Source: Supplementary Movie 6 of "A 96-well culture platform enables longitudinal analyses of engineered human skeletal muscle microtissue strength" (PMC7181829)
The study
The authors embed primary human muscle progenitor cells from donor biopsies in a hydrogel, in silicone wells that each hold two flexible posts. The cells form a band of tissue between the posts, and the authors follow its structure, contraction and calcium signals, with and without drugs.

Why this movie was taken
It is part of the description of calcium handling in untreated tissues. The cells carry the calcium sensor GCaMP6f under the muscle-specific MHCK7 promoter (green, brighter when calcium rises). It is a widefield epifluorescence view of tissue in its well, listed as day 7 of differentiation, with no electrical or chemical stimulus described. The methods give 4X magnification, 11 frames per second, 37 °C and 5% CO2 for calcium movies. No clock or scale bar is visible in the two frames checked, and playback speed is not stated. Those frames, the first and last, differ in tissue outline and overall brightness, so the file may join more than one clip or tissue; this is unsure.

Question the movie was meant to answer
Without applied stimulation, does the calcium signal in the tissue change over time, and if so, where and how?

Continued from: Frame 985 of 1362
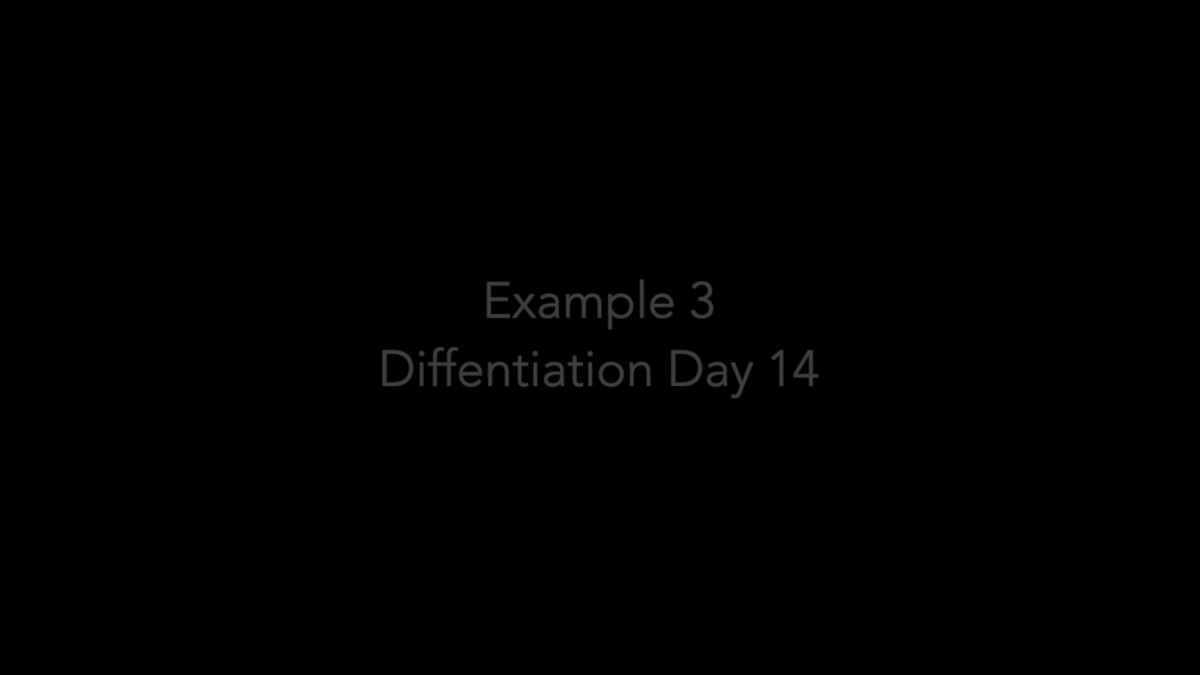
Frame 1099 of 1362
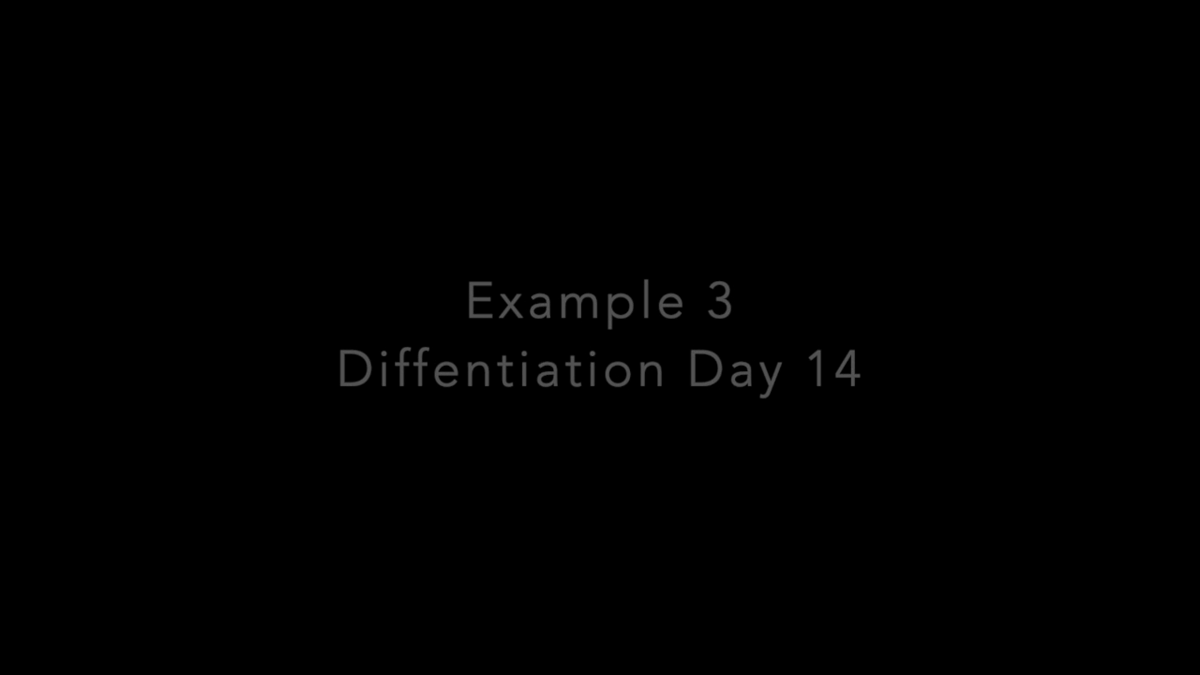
No muscle is in view from frame 985 to frame 1099: only the day 14 title card appears and fades, so this stretch says nothing about calcium in any of the tissues, and the day 14 myotubes may have been active or quiet before their clip begins.

When they appear, how each event fills its fibre will be more telling than how bright the band is, since overall brightness also depends on how much GCaMP6f the cells have made. Rises along whole fibres with few local flares would suit better-organised coupling between the membrane and the sarcoplasmic reticulum, while patchy flares would suit local store release. Few events of any kind could mean a steadier resting membrane potential, but also loss of healthy fibres or simply a short clip. If round cells still switch separately, unfused muscle cells probably persist at this age.

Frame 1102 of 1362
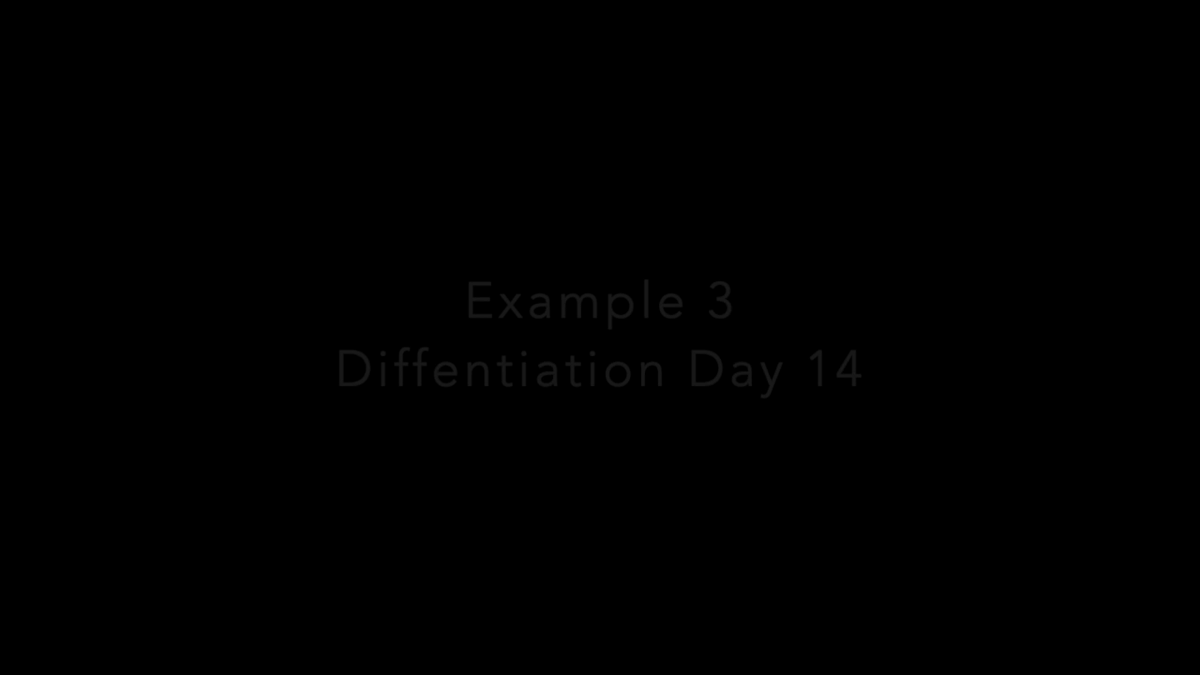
The day 14 myotubes are still out of view at frame 1102: only the title card is fading, with no tissue glow behind it, so nothing can be said yet about their calcium, their resting GCaMP6f level or their movement. The dimming belongs to the edit and reports no calcium clearance.

If the day 14 clip fades in as the card fades out, a brightening shared by the whole band in its first frames could be mistaken for the tissue-wide calcium rise that neither earlier clip showed. A real shared release should raise the myotubes above the glow outside the tissue and then decline as SERCA refills the stores, whereas a fade-in would lift muscle and background together and then level off. The first fully lit frame is therefore the safer baseline for judging whether these older fibres fire alone or together.

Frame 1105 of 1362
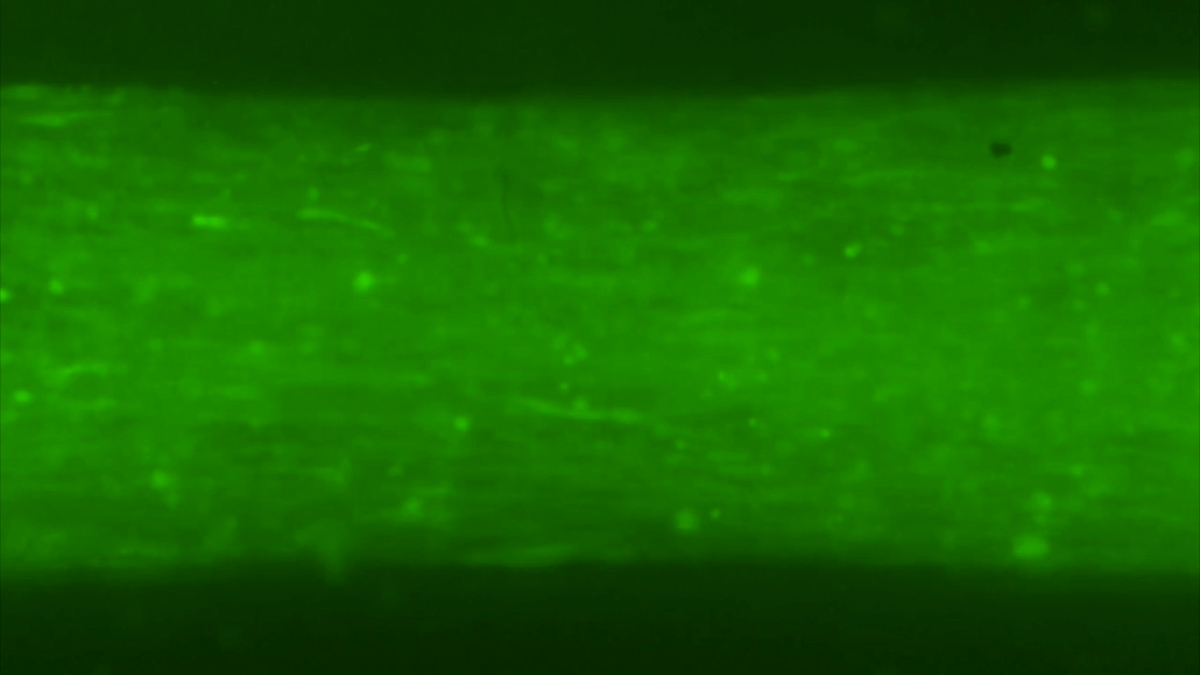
The day 14 myotubes come into view with most of the band giving an even, diffuse GCaMP6f glow and no long fibre strongly lit, which would fit fibres mostly at rest with calcium held in their stores. The tissue is already fully lit at frame 1104 and looks the same at 1105, so its sudden appearance is a cut, not a shared calcium release, and the slow fade-in I warned about did not occur.

Fine streaks along the long axis show that the myotubes remain aligned, and the gently inward-curving margins probably reflect cells pulling the hydrogel inward between the posts. A thin oblique myotube mid-band, a curved segment with a shorter one beside it nearer the upper margin, and a fibre at the lower margin stand out modestly, through a transient, more sensor or better focus. Round cells are also present, so unfused muscle cells probably persist. No calcium change or contraction can be claimed yet; this is the baseline.

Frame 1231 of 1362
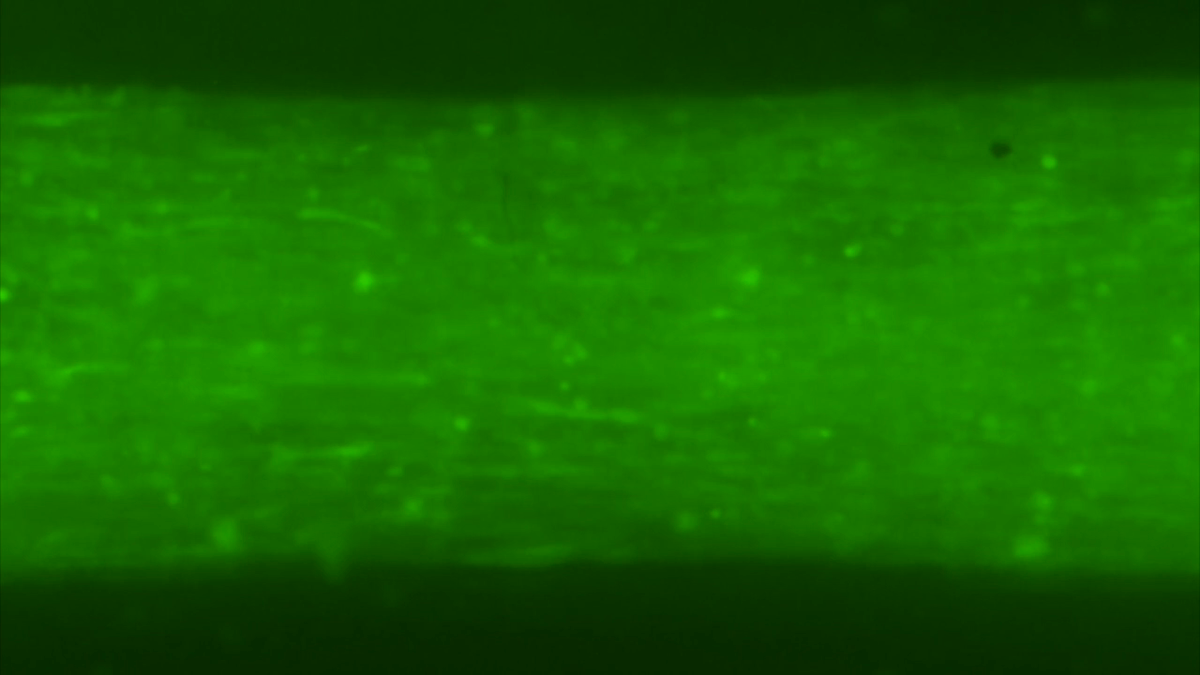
The day 14 muscle cells also raise and clear calcium out of step, so no shared rhythm appears in this older example either. The short segment beside the curved one fades steadily from frame 1105 and is faint by 1174, while a straight mid-band myotube brightens along its visible length at 1123, dims and rises a little again at 1174. The curved segment dims to about half its contrast by 1174 and is fully bright again by 1210, so its signal includes changing calcium and it can release repeatedly. A thin myotube toward the upper margin lights along its length at 1156 and fades over the following images, and another fibre nearer the lower margin lights only at 1225. Whole-segment rises would suit excitation along the membrane, but the held images cannot exclude a travelling wave of store release.

Round cells remain active: one builds over several images from 1123 to a peak at 1156 and has dimmed by 1210, a slower rise than in most cells, which would suit gradual store release before SERCA clearance wins. The oblique mid-band myotube stays visible throughout with almost constant brightness, so abundant sensor could explain it. The band's margins stay put, indicating no visible summed contraction.

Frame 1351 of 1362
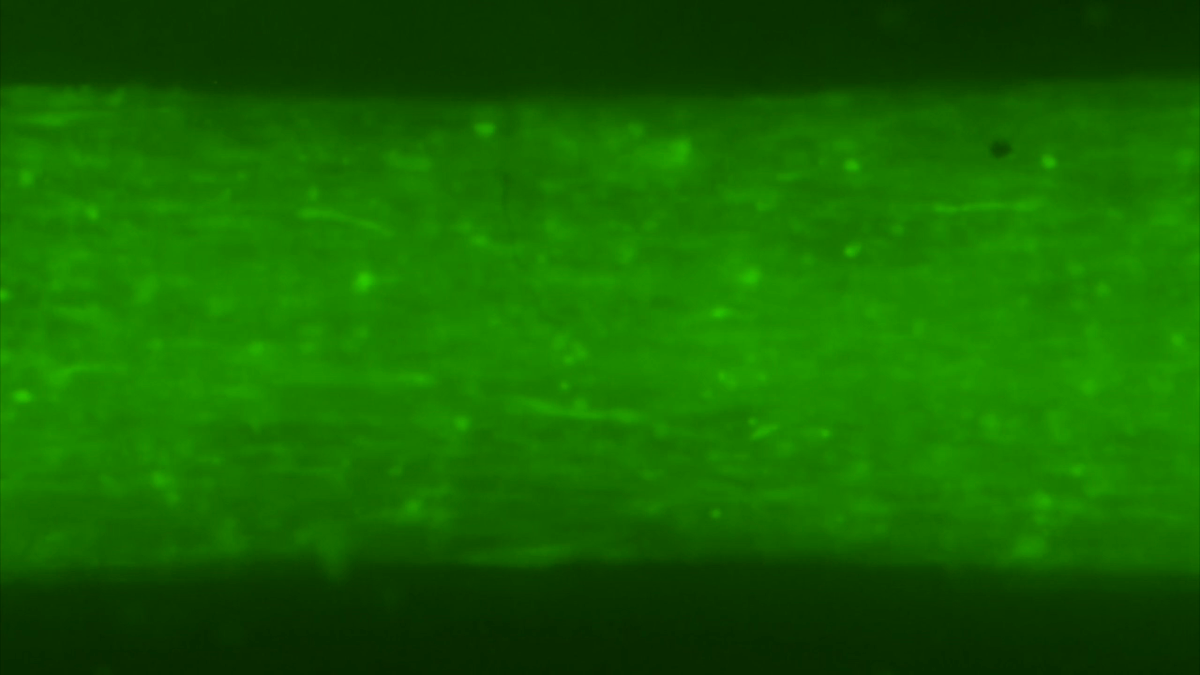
The day 14 muscle cells keep releasing and clearing calcium separately, and several now repeat a full cycle of rise, recovery and second rise. The thin myotube toward the upper margin that lit at 1156 is lit again at 1261, indistinct by 1330 and bright at 1348 along a similar length, giving three events roughly 90–105 frames apart. The curved segment fades to about half its contrast by 1297 and jumps back at 1312, as it had by 1210. SERCA has probably refilled their stores in between, and repeated excitation of the membrane could explain the matching extent. A short oblique segment mid-band flares at 1261 and decays to near baseline by 1312, while its neighbours do not follow, which argues against strong coupling.

Near the upper margin, a broad, blurred patch appears at 1312, peaks at 1330 and begins to fade by 1348, probably a cell out of focus. A round cell nearby, which had peaked at 1174, fires again at 1312; shared onset could be chance or local coupling. The oblique mid-band myotube still never goes dark. The band's margins stay still, so these releases produce no visible summed contraction.

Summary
Donor muscle progenitors have fused into myotubes aligned between two posts. In skeletal muscle generally, membrane excitation makes Cav1.1 open RyR1, the sarcoplasmic reticulum releases calcium, and SERCA recovers it. GCaMP6f reports the calcium rises, but not what starts them. Three clips, labelled day 7, 10 and 14 by their title cards, show single cells doing this separately over a diffuse glow that stays within about 1.5%. At day 7 (361–562), a bent myotube fills along its visible length by 535, and an oblique one lights at 430 and again at 550. At day 10 (685–982), a long fibre lights at 826 and is faint by 862, and an oblique myotube near the upper margin lights at 757, 862 and 967. At day 14 (1105–1360), a curved segment dims by half and recovers twice, and a thin myotube lights at 1156, 1261 and 1348. Round, probably unfused cells switch separately throughout. Neither the band margins nor the texture inside it visibly shifts, so no summed contraction is visible.

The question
Yes: without described stimulation, calcium changes in individual myotubes, short segments and round cells scattered through the band, repeatedly and out of step. No tissue-wide rise appears in any image. In the same study's electrically paced day 7 tissue, by contrast, the whole band roughly doubles its signal and visibly shifts, so such an event would have been recognised here. Onsets are spread over the images about as independent events would be, and round cells near each other do not start together more often than chance. The movie answers clearly whether and where, but only partly how. Each clip has only 12–17 distinct images, each held for 15–18 frames, which hides onset speed and spread, so membrane firing cannot be separated from store release, and real time is not known. The clips may be different tissues, with different sensor levels, so they cannot establish an age trend.

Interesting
Several cells repeat at similar intervals: a day 10 round cell jumps at 739, 826 and 916, and myotubes at day 10 and day 14 each light three times about 90–105 frames apart. Refilled stores or a slow membrane pacemaker could set such an interval; I am confident of the recurrence, but not of a true rhythm from three events. Longer recording with voltage imaging, tetrodotoxin and RyR or SERCA blockers would test this.

Round cells and elongated segments lose calcium signal at similar rates, falling by half in about two held images, so unfused cells show no clear sign of slower clearance. I am fairly confident of the similarity at this resolution, but not of cell identity. Nuclear and myosin staining after imaging would settle identity.

Two neighbouring fibre pairs at day 7 rise and fall in step, at 379–430 and 517–550. They could be coupled, be branches of one myotube, or coincide; confidence in coupling is low. Cultured rat myotubes can be electrically connected or incompletely fused [PMC5095645]. Faster imaging with a gap-junction blocker or dye transfer would test this.

A short day 10 cell becomes nearly three times brighter at one end at 775 and is still fading at 811. Local release or an overlapping cell could explain it; my confidence in either is low. Faster confocal imaging with a calcium-insensitive reference protein would distinguish them.

